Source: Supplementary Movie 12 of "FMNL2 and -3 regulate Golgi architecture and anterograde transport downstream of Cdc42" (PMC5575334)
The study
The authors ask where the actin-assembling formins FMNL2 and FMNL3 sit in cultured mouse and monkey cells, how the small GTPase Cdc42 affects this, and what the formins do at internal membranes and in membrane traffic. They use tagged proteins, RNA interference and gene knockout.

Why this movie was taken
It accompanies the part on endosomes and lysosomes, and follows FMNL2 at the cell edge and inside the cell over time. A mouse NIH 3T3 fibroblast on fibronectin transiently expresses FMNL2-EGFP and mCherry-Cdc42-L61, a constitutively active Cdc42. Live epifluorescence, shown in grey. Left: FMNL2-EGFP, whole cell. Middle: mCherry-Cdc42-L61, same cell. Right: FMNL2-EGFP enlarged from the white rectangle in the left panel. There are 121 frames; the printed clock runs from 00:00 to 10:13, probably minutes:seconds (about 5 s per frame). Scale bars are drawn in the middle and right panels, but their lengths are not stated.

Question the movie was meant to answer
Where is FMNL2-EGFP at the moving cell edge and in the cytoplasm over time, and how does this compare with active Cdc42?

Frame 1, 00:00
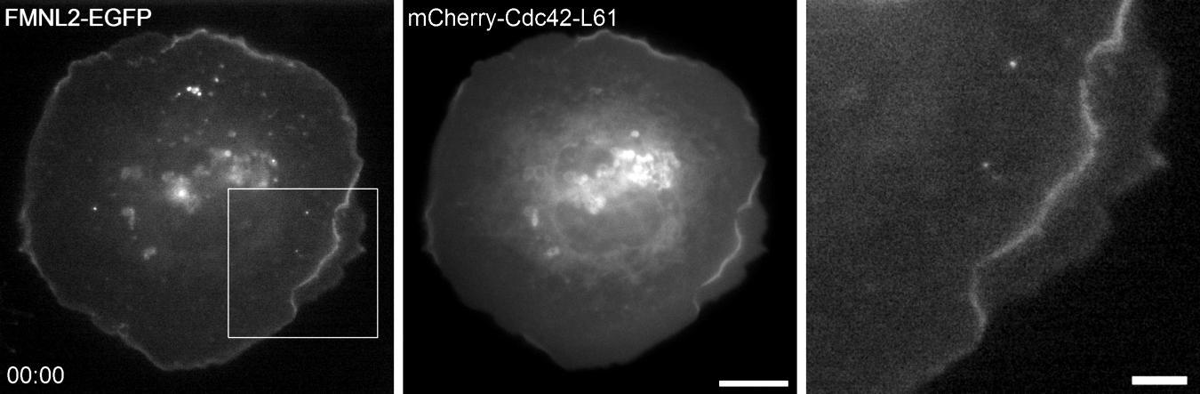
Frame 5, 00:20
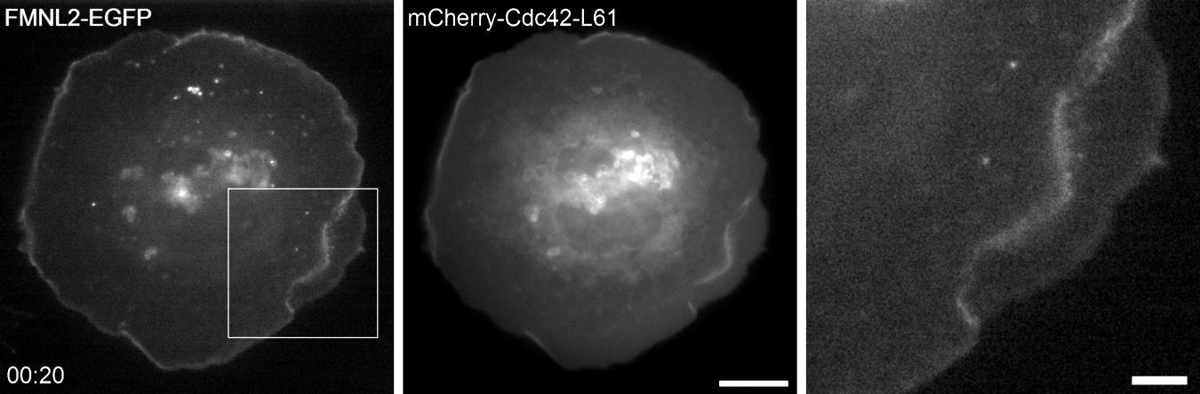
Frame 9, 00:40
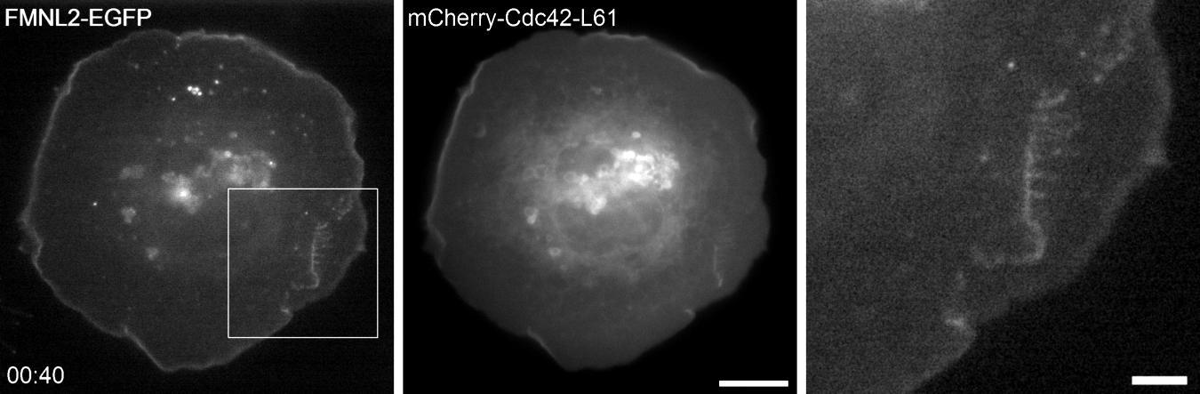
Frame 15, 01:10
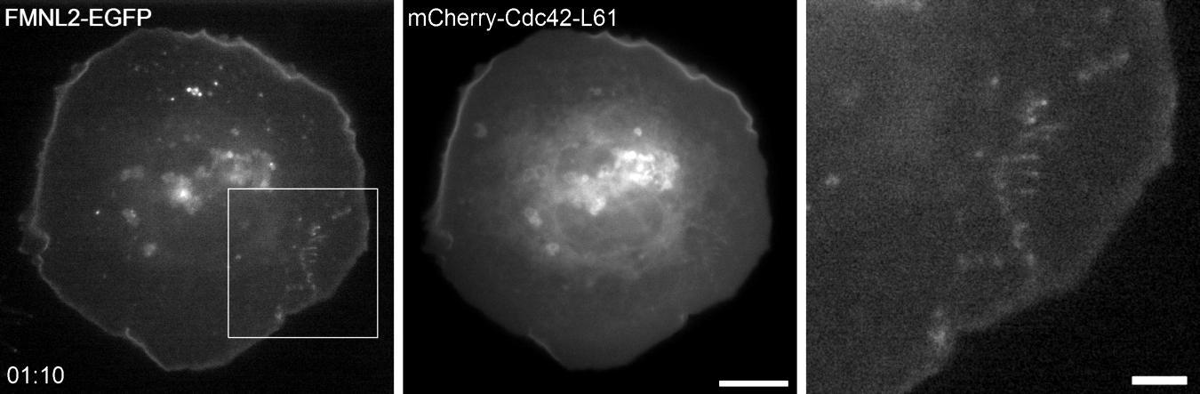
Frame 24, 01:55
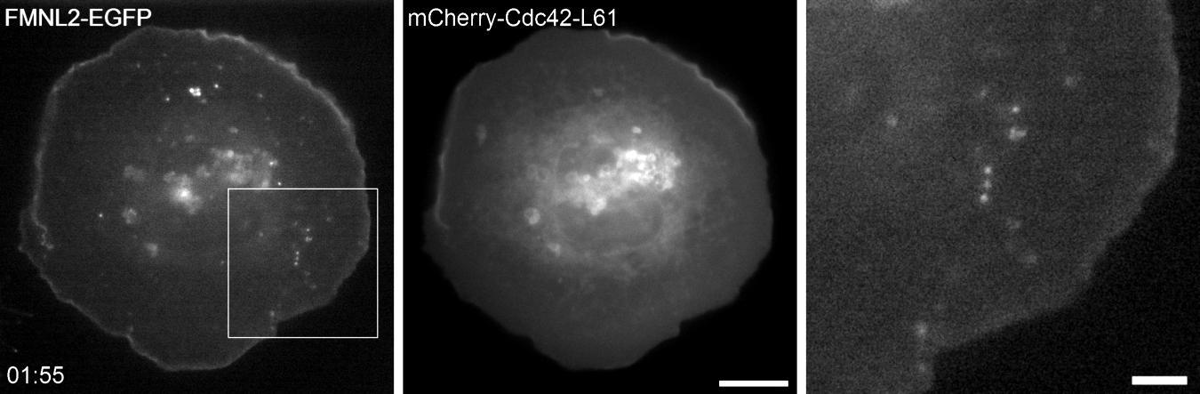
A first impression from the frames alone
The collapsing ruffle resolves into a ladder of evenly spaced FMNL2 rungs, and each rung seems to give rise to one long-lived punctum. Seen: as the FMNL2 line stalls (about 00:30 to 01:10) it grows near-parallel rungs about a third of a local scale bar apart, pointing back toward the margin. Three neighbouring rungs at 01:10 sit where three stubby bodies lie at 01:40 and three round puncta at 01:55, with similar order and spacing. The longest rung shortens from its outer end into the clump that later rounds up. The notes describe the condensation but not this apparent one-to-one mapping or the regular spacing. Inference: a falling membrane sheet may buckle at a set wavelength, with each pleat closing into a tubule or vesicle. Alternatively, regularly spaced actin bundles may organise the FMNL2 and shorten. Either would mean the ruffle's mechanics set the number and spacing of the internal FMNL2 bodies.

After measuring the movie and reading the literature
A collapsing ruffle breaks into rungs, then dots
In one collapse in one cell, a wave-like fold fell back onto the surface and broke into about eight near-parallel strands roughly 0.9 micrometres apart; four ended as single bright dots, three merged into one clump, and one could not be followed.

The decisive tests are missing: there is no actin, membrane or fluid label, no change of membrane tension, and only one ladder. What follows describes one collapse in one cell. 

Ruffles often fall backward onto the cell, and the source authors reported that FMNL2 then appears as spots. The question is what lies between line and spots. 

As the FMNL2 line moves inward, near-parallel rungs appear on its outer side, clear by 00:25 and sharp at 00:40-01:15. They exceed row noise more than twofold and are visible in the un-enlarged panel. The same rungs occur in the Cdc42 channel: profiles correlate at 0.64-0.85 in frames 6-16, falling to 0.40-0.53 in frames 17-19. Two brighter EGFP-only spots give no red signal, so bleed-through is unlikely, although two of eight individual rung points lie within red noise. 

Kymographs along three neighbouring rungs show the two ends converging at about 01:25-01:45, leaving dots in the same order. In two the outer end is measurably faster. In the third, a bead and an inner body coexist for two frames before one dot remains, so that dot may combine both. Overall, four of about eight rungs end as single dots, three merge into one clump and one is untraced. Two dots coalesce at about 04:40-04:55, and the products last to the end; the tracker lost the dot from a fourth rung early. Strict one-to-one mapping therefore fails. 

Spacing averages about 0.9 µm, but it is more even than chance in only three of seven profiles, or one of seven under a stricter resolution limit. Three of four collapses in this cell formed lines, loops or clumps without a ladder. Two movies of other cells show none, though neither has a comparable fold. 

I favour membrane pleats or tubules that release at the outer end and recoil (about 55%). The main rival is actin spikes built into the ruffle and exposed as the veil falls (about 33%); FMNL2 promotes filopodia and Cdc42 would mark them too. The dots also keep some Cdc42 signal, so no sorting of the two proteins is shown. Whether the dots are internal, and whether mechanics sets their number, is untested. 

The source paper reports the endpoint, not the rungs. Among papers opened, collapsing cups giving Rab10 tubules, tentpole ruffles and active-Cdc42 carriers are nearest. What remains new is a well-resolved intermediate, seen once, of a known process.

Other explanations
1) Actin microspikes or filopodia within the ruffle, exposed as the veil collapses and then shortening: about 33%. FOR: linear ruffles have columnar spikes (PMC11507850, abstract); FMNL2 promotes filopodia and dorsal ruffles; filopodial shafts are faintly visible with FMNL2-EGFP in the B16 movie; spikes would carry Cdc42. AGAINST: rungs are labelled along their length, and the bead on rung 174 starts at the outer end. Not excluded.
2) Threads or folds that flatten, with puncta as surface aggregates: about 8%. FOR: internalisation was never tested. AGAINST: puncta persist about 8 min, move inward and coalesce.
3) Puncta unrelated to rungs: about 3% for rungs 157 and 191, higher for 174 because of frames 18-20.
4) Row noise, compression or display artefact: under 1%; control strip, left panel and second channel agree.
5) EGFP bleed-through: under 3%, though the control is only two spots.

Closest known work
Nearest, opened: the source PMC5575334. Same: back-folding ruffle gives FMNL2 spots. Left as new: the rung stage, its presence in the Cdc42 channel, and the mixed rung fates, from one ladder.
PMC8203412 (opened): collapsing macropinocytic cups turn into Rab10 tubules in macrophages. Differs: a few tubules that extend toward the cell centre along microtubules, not a row shrinking to dots.
PMC8355319 (opened): macropinosome formation by lattice light-sheet; discusses filopodial 'tentpoles' (original tentpole paper not opened). Differs: twisting that seals a macropinosome.
PMC4712783 (opened): GRAF1 and active Cdc42 on clustered tubular or disc carriers. Differs: 20-60 nm carriers near the basal surface.
PMC9579038 (opened): FMNL2 with IRTKS gives filopodia and dorsal ruffles; supports the spike rival.
PMC2830936 (opened): R-Ras taken up from ruffles; no ladder in passages read.
PMC12752515 (opened): Rap2 on retracting ruffles, removed by macropinocytosis; no ladder in passages read.
PMC11507850 (abstract only): linear ruffles have columnar spikes.

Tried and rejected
Strict one-to-one mapping: rejected (4 of 8 single, 3 of 8 merge, 1 untraced; two puncta fuse later). Set wavelength: not established (P below 0.05 in 3 of 7 profiles at 8 px exclusion, 1 of 7 at 10 px). Generality: no ladder in 3 of 4 collapses, although the left panel resolves the first ladder at the same magnification. Loss of Cdc42 from the puncta: withdrawn, because puncta have red contrast like the rungs. Row noise and compression: rejected. Bleed-through: unlikely. Automatic long-term tracking confused or lost puncta, so persistence and fusion were read by eye from the montage.

